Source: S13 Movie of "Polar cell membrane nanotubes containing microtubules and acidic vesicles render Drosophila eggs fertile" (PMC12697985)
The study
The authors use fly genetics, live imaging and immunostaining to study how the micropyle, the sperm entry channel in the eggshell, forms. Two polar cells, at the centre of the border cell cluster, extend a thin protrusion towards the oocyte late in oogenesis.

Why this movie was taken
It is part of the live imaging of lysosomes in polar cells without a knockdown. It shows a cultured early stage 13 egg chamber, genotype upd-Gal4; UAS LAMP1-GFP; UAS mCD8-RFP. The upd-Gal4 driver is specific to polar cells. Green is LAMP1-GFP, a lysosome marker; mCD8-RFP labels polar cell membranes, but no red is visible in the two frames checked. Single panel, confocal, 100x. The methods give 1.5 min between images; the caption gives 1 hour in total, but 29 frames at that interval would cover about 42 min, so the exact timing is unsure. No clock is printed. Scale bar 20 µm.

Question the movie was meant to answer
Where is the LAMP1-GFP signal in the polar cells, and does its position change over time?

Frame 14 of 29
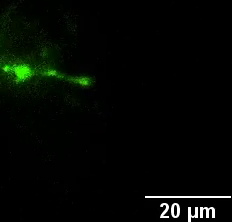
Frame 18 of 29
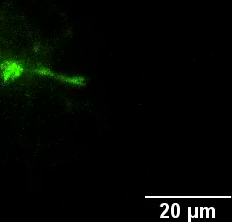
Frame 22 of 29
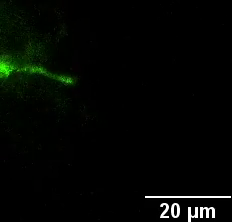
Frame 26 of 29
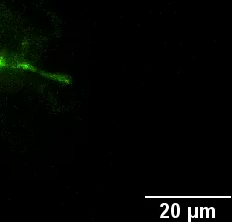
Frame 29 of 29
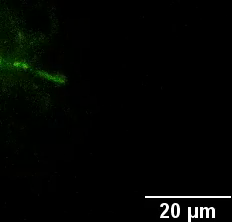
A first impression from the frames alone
Ordered changes along the process look like a backward pulse of lysosomes through the neck. Seen: a compact bright spot stands out in the far part at frame 21. The process is almost continuous at frame 22, the near cluster brightens and compacts in frames 23-25, the base is filled around frames 22-24, and the neck link is weak again at frame 24. The notes report a loss of about a fifth of far LAMP1-GFP from frame 21 to 22 with level membrane signal. Inference: this order (far, neck, near cluster, base) fits a burst of return transport toward the bodies. Forward filling from the bodies at the same time, or focus change at the base, could produce part of it.

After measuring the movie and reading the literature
Lysosome marker slips back, then partly vanishes
In one fly egg chamber, a bright patch of lysosome marker in the thin arm of the polar cells slid about 2-3 µm back towards the cell and about a quarter of the outer signal then vanished in one frame, but where it went is unknown and a return pulse to the cell is not shown.

In late oogenesis the two polar cells send a thin process into the forming sperm channel, and lysosomes in it are thought to help open the eggshell. The first reader saw an ordered change in LAMP1-GFP at frames 20-25 and read it as a pulse of lysosomes returning to the cell.

What cannot be settled comes first. This is one event in one chamber. The pulse did not recur in the one independent chamber where it could be seen (0 of 1, S14/S15). The cell body is saturated, there is one optical plane, and frames are 1.5 min apart, so where the lost signal went is untested.

S13 alone cannot test the idea, since its red is only the display colour of the green. S12 is the same recording with membrane RFP and brightfield, so I measured both markers in a frame that moves with the funnel.

The early part is there. The far LAMP1 peak moves from 4.7 to 1.9 µm in frames 16-21, and signal at 1-3 µm rises 84% against 12% for membrane. From frame 21 to 22 the far part loses 25% of its LAMP1 while RFP changes by +6%. Bleaching or simple defocus would not do that.

Several measurements speak against a pure lysosome slide. The shallow RFP peak also moves back, 4.2 to 2.1 by frame 19; far centroids shift equally; RFP dims at the tip; and green is lost at the tip at frame 22 as well as at the spot.

The later part is weak. Near and base gain at frame 22, but with the neck change this is about 41% of the loss in fixed windows, and about half, near alone, with less stable moving boundaries (+3.2 SD). The near gain refills an earlier dip, and the neck does not brighten. Compaction and neck weakening at frames 23-24 occur in the membrane too, one of the reader's own refuting outcomes. Frames 21 and 25 are the sharper frames of a four-frame compression cycle.

A backward shift with some passage through the neck is my best reading (about 50%); a full ordered pulse is unlikely (about 12%); a tilt of the process is the main rival (about 25%). Passage, motors and single lysosomes are inference.

The paper already mentions back-and-forth vesicles and suggests recycling to the polar cells, without plotting it. Return of Lamp1 lysosomes is established in axons. What is left is the timing and size of one distal loss, at odds with the paper's remark that the signal does not fade. Fast z-imaging with photoconversion of the distal part would decide.

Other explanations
1. Tilt or shape change of the process relative to the optical plane (about 25% as the main cause). For: RFP tip loss in f16-19, RFP peak shift, equal centroid shifts, joint green/RFP change at f24. Against: f21-22 far loss with RFP level; green at u 1-3 grows far more than RFP. Lysosomes lying at another depth than the bulk membrane would rescue it.
2. Full ordered pulse far-neck-near-base as stated (about 12%). For: far loss and near/base gain at f21-22, near +3.2 SD with moving boundaries. Against: gain is 41% to about half, refills a dip, no neck rise, f23-25 steps shared by membrane.
3. Local loss of GFP by quenching, degradation or release (about 13%, may coexist). For: unrecovered and lasting loss, including u 5-7. Against: no direct evidence; out-of-plane material is not excluded.
4. Forward filling of near cluster from the bodies (may coexist, not excluded): base and near rise together; body saturated in 9-24% of its signal pixels.
5. Compression: sharpness cycles every 4 frames, f21 and f25 being sharper; flatters the 'compact' spot and cluster, but cannot give the slide or the lasting integral loss.

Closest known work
PMC12697985 (opened): nearest; same chamber, already states back-and-forth vesicles and proposes return to the polar cell. Left as new: only the timing and size of one episode, a 25% distal loss with level membrane, against its remark that the signal does not fade.
PMC3585007 (opened): zebrafish axons, Lamp1-tagged lysosomes move both ways in kymographs and Jip3 is needed for the return by dynein; same marker and direction, but neurons, resolved particles and a tested mechanism.
Not opened, search results only: PMC9452499 (two-way lysosome transport, ARL8), PMC6176938 (Arl8 in Drosophila), PMC8291706 and PMC6787037 (lysosomes in tunnelling nanotubes, transfer between cells).

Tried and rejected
Red in S13 as membrane marker: it is 22-25% of green at every level, so display colour; membrane must come from S12, after subtracting 0.23 of green, with clipping in bright parts. Moving neck/base boundaries: give near +2929 (+3.2 SD), but boundaries jump between frames; reported, not preferred. Tip-aligned frame: tip jumps about 3 px relative to the funnel at f21-22. Far centroid: shifts equally in both markers, so it does not separate them. Wider box (30 px): same far fall, 21365 to 15968, so not a line-tracing error. Body budget: no rise seen (88184 to 80773 at f21-22, f23 86415) but saturated, so not usable.

